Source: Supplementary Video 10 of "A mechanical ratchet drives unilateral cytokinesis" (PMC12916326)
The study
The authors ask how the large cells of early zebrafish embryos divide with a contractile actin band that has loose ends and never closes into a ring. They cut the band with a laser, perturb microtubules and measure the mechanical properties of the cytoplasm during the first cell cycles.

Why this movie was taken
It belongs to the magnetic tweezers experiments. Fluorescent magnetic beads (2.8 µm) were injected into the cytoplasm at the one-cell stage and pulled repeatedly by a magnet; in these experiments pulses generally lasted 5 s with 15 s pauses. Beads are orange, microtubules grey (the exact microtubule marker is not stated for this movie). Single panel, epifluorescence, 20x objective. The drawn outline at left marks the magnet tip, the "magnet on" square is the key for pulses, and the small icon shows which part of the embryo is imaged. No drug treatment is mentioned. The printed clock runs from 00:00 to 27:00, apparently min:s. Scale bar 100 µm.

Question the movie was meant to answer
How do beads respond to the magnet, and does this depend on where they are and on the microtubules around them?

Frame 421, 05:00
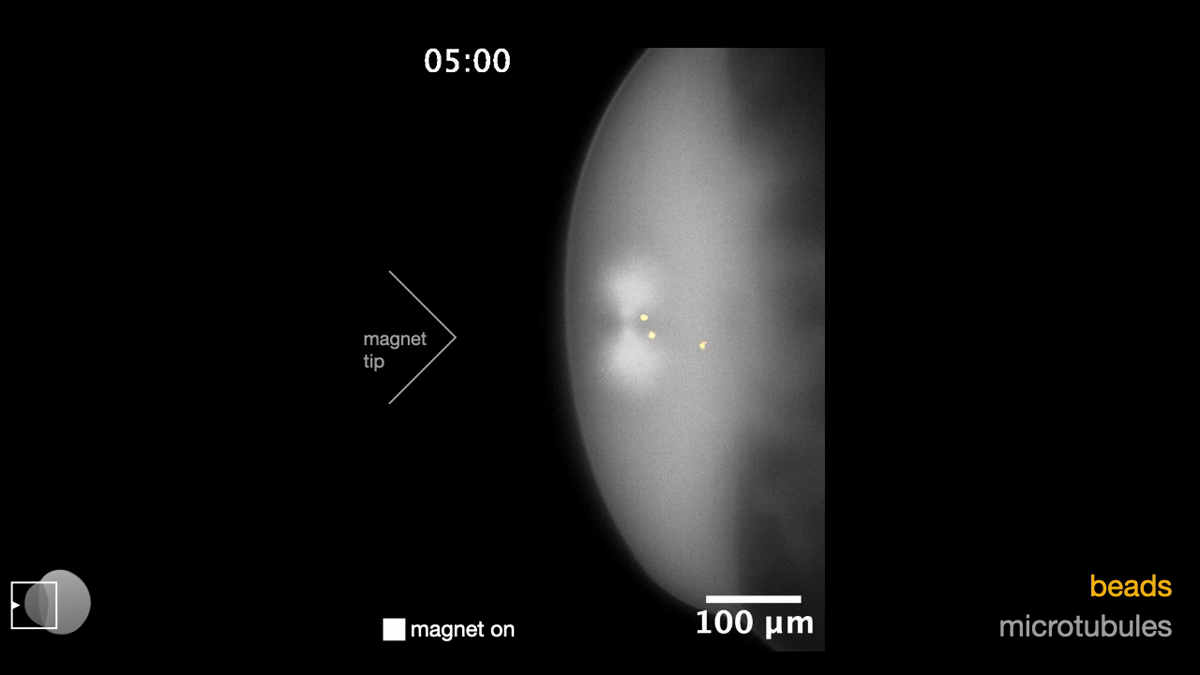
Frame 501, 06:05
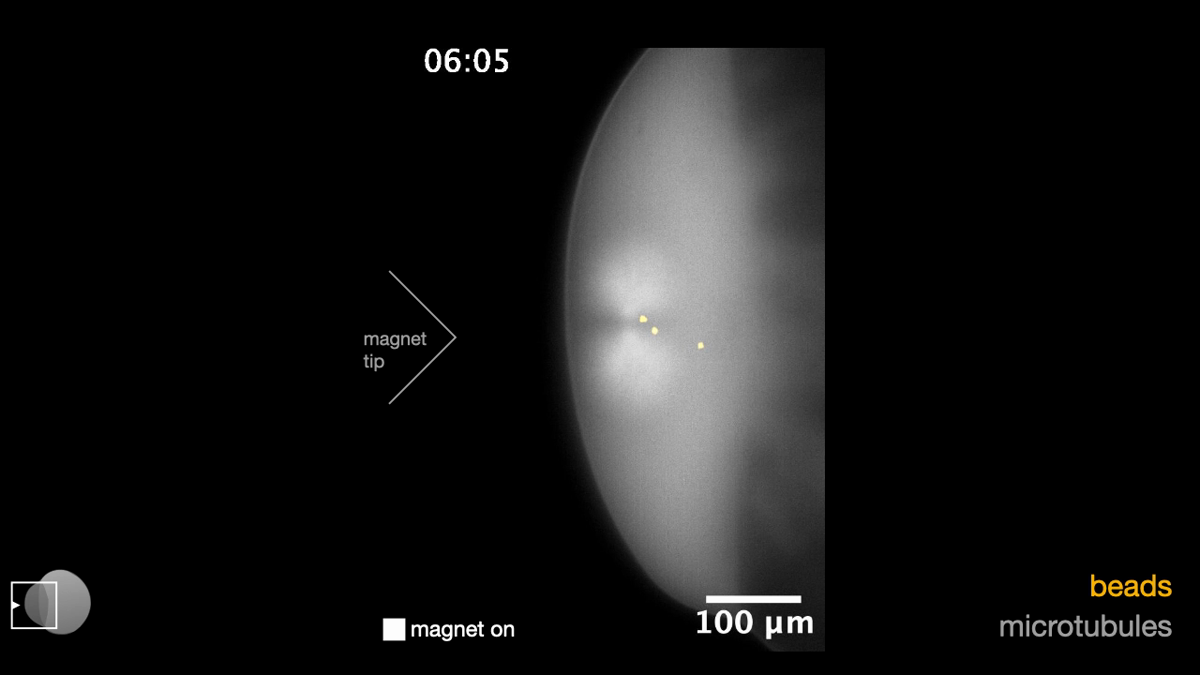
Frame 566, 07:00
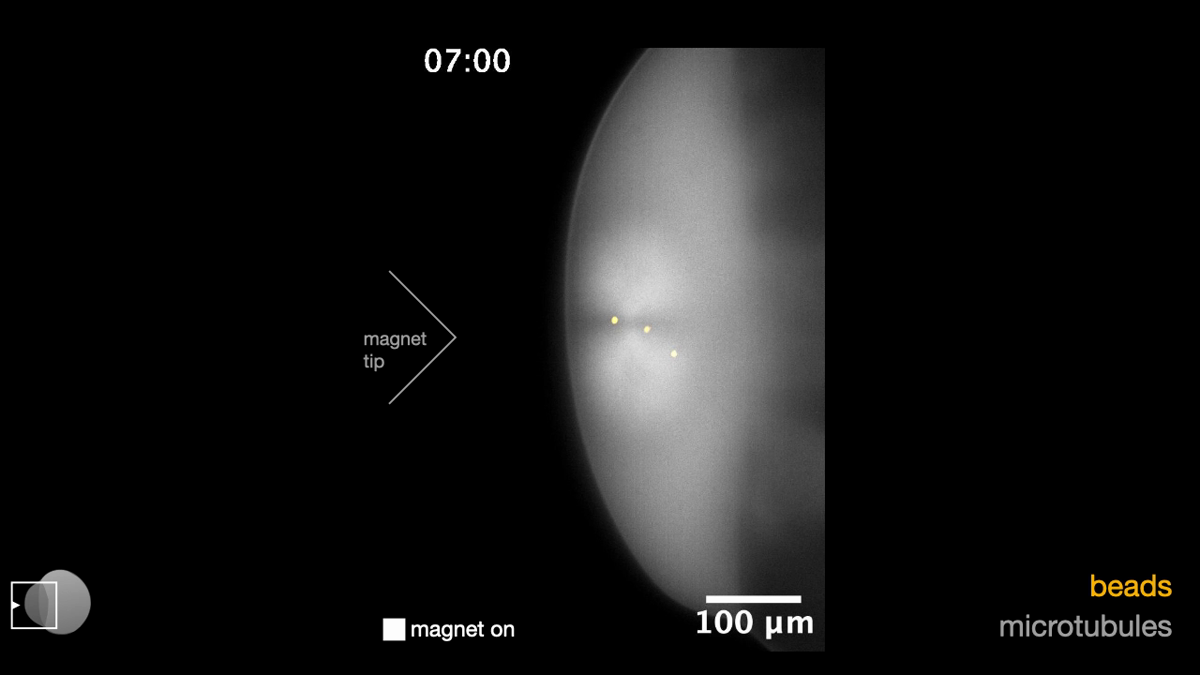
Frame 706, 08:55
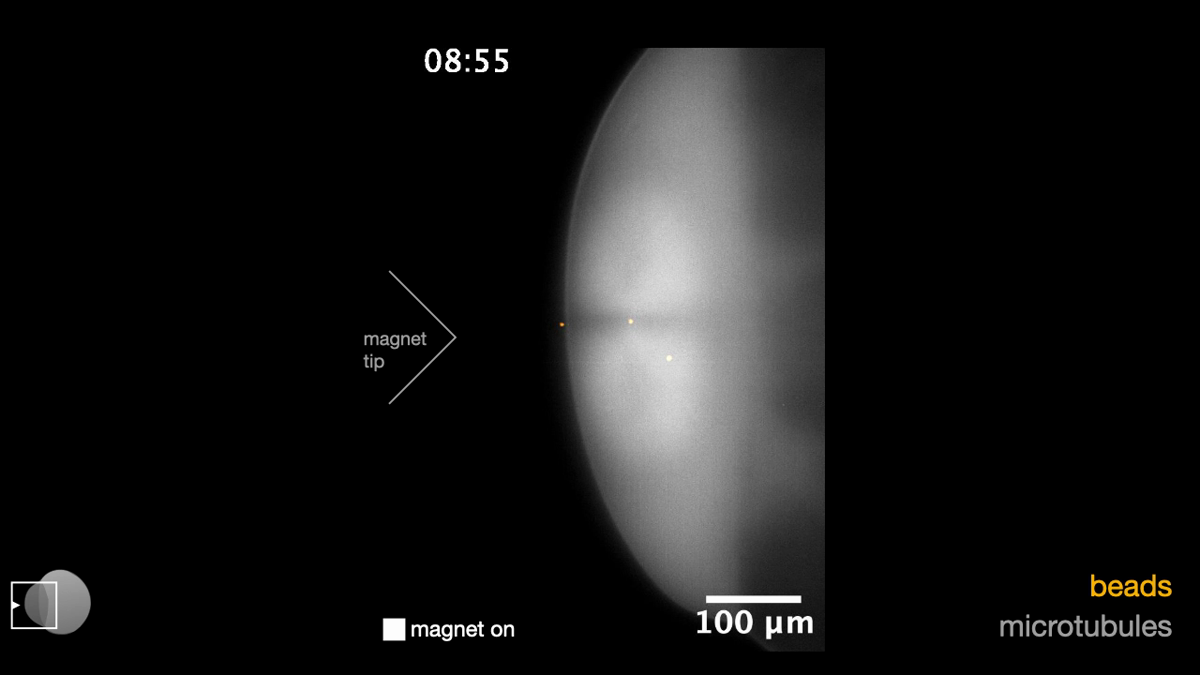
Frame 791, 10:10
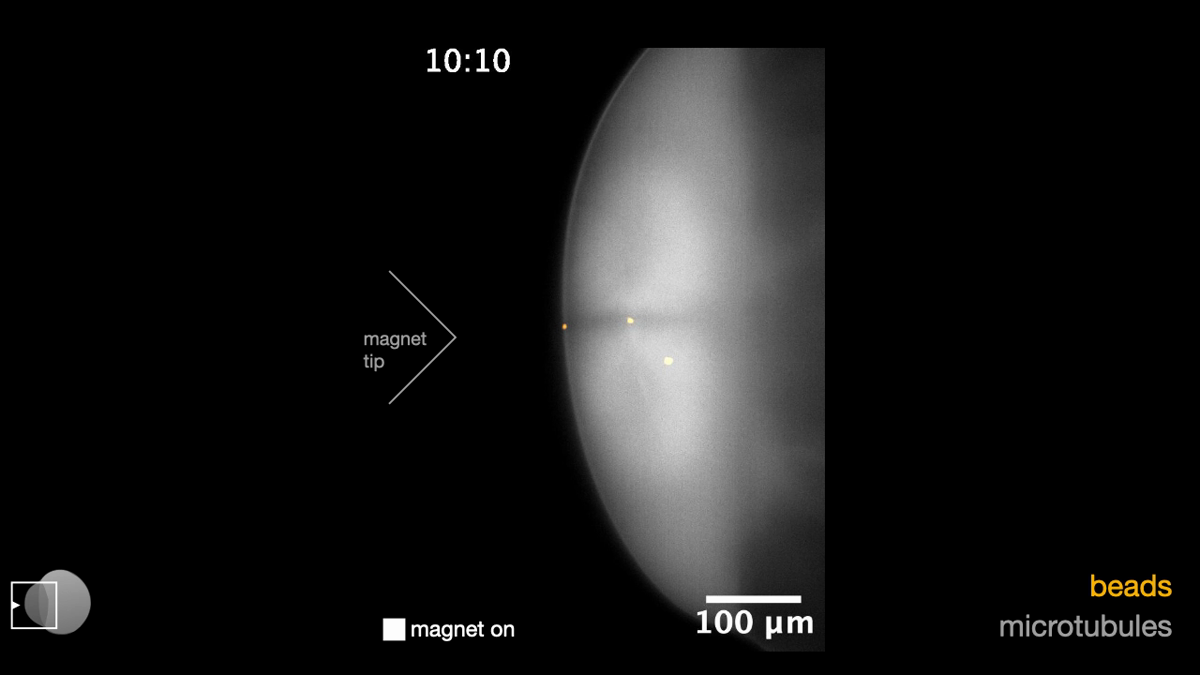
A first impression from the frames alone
The gap seems to contain a resistive plug where successive beads stall. Seen: three beads gain little when pulled from the same place, then move far once past it. The leading bead gains about 5 µm at 04:20-04:40, then about 30 and 55 µm. The middle bead gains about 10 and 15 µm (06:15, 08:15), then about 40 µm. The later gap bead gains about 12 µm (14:25), then about 47 µm (16:15) after starting only about 11 µm nearer the tip. Weak pull is not a full explanation: about 30 s pulls moved beads about 50 µm from equal or greater distance elsewhere (02:15 near the spindle, 20:25 in the former aster). Inference: the 'fluid gap' is probably graded along its length. Midzone or spindle remnants, or packed organelles, could form a stiffer inner plug while the outer part flows. The site would have to persist about 10 min, longer than the midzone remnants the notes assume. Unequal beads, depth or timing could also produce this.

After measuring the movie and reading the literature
Fluid gap between asters may stiffen deeper in
In one dividing zebrafish egg, all three magnetic beads (or clumps) pulled through the gap between two microtubule asters moved slowly deep in the gap and faster about 55-65 µm from the cell edge, more than the stronger magnetic pull predicts, but focus and bead depth were not controlled and the cause was not tested.

First, what cannot be shown. Bead depth is unknown, there is one embryo, no other movie has beads, and nothing was perturbed. So the cause is untested, and a plug (stiff, with softer material behind) is untested because no bead was pulled from behind the slow zone once the gap had formed.

Between the daughter asters of the zebrafish egg lies a thin, microtubule-poor gap. The paper calls it fluid because beads there move as in M-phase, and cites this movie. The reader noticed that beads deep in it barely move, then leap.

That is real. Gains per pulse were 4.9, 31.7 and 55.7 µm for the leading bead, 10.1, 16.1 and 42.8 for the middle, and 12.6 and 48.0 for the late one. All three speed up 55-65 µm from the edge. But the first 4.9 µm stall is behind the anaphase spindle, and of six later pulses with a bead deep in the gap only three have it in focus and near the axis.

The magnet pulls harder near the tip. With the paper's curve, read by eye, a 2.7-fold rise in mobility remains, 2.4-3.3 for a shifted tip, in 3 of 3 beads. The depth cut was chosen after the tracks were seen, and inner and outer values touch. Three speed-ups come late in a pulse, but two beads starting farther out are fast at once. Measured against its own M-phase mobility, the middle bead deep in the gap is as hindered as the aster bead (0.13 against 0.15), the leading one less so (0.38); outward they reach 0.40 and 0.83.

The microtubule signal, relative to the flanking asters, is highest where beads are slow; in absolute grey there is no peak, only a plateau or rise inward. This fits a gap that opens as a wedge towards the edge, with asters abutting deeper in. That link is inference from blurred widefield images.

Rivals remain: beads out of plane (about 25%), a midzone plug (10%), timing (9%), force alone (8%).

Nearest opened work is the source paper, which plots tracks from apparently the same embryo without speed along the gap, and a preprint on a fluidised midplane in frog and medaka. What is left is a possible depth gradient, in one embryo, worth pulling many beads at known depth with a midzone marker.

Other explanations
1. Depth and focus: beads below the plane, near aster, enter the thin gap only as they come into focus. For: B 8:15 dim, D 14:15 defocused, focus or brightness jumps near 9:10-9:25 and 12:50-12:55. Against: A 6:15 and the start of B 10:15 are in focus and slow. About 25%.

2. Discrete spindle or midzone plug (the reader's idea). For: A 4:15 stalls behind the anaphase spindle; the authors say beads stuck in the spindle are excluded from M-phase data. Against: no midzone marker; region behind unsampled; slow motion at that depth to 14:15-16:15. About 10%.

3. Force alone. For: calibrated force rises about 1.7 fold from x 640 to 600, a real part of the raw fourfold change. Against: 2.4-3.3 fold remains for three tip positions. Curve and tip are approximate. About 8% as sole cause.

4. Cell-cycle timing or the course of each pulse. For: all three beads slow down or stay slow at 4:15; D speeds up at 16:15 as asters fade; three speed-ups come late in a pulse. Against: A fast and B slow in the same 8:15 pulse; C still held at 16:15. About 9%.

5. Bead clump size. Large: A, B and C moved 45, 55 and 11 µm at 2:15. It spoils comparison between beads but not each bead against itself, unless clumps changed; A did merge at about 2:45. About 3%.

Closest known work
PMC12916326 (source, opened in passages): nearest. Same embryo and gap, called fluid and M-phase-like. New here: mobility along the gap, force-corrected, for 3 beads.

PMC13640693 (preprint, opened in passages): fluidised midplane between stiffer asters, patterned by Aurora B, in Xenopus extract with Xenopus and medaka embryos; passive beads least diffusive within asters; antiparallel bundles at the midplane. Same: soft midplane. Differs: passive tracking; no stiff deep segment along the gap in the passages read.

PMC12979205 (opened in passages): zebrafish and extract asters meet at low-density boundaries with local inhibition. Same: gap structure. Differs: no pulling in the passages read.

PMC7759381 and PMC13081819 (abstract openings only, not opened): co-movement in frog egg cytoplasm; microneedle pulling of midzone bundles.

What is left as new: a possible depth gradient inside the gap, in one embryo.

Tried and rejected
- Force alone: 2.4-3.3 fold left after calibration.
- My earlier statement that beads creep in the deep gap about 3 times more easily than C in the aster: withdrawn. It compares different beads. Divided by each bead's own M-phase mobility, deep gap is A 0.38 and B 0.13, and C in the aster is 0.15, so B deep in the gap is as hindered as an aster bead. Outer gap is A 0.83, B 0.40. D has no M-phase value.
- Drift: edge and edge beads stay within a few px; one duplicated frame pair (8:25/8:30) handled with 10 s windows.
- Recoil as an elasticity test: -2.4 to 3.1 µm in A, B and D, mixed with drift; not usable at 5 s sampling.
- Positive control: same measure gives 0.0043 for C in the aster and 0.029 in M-phase.
- Edge sharpness as a focus measure: jumped near frame 685 when a bead arrived, not used.
- Plug with softer cytoplasm behind: not testable here.

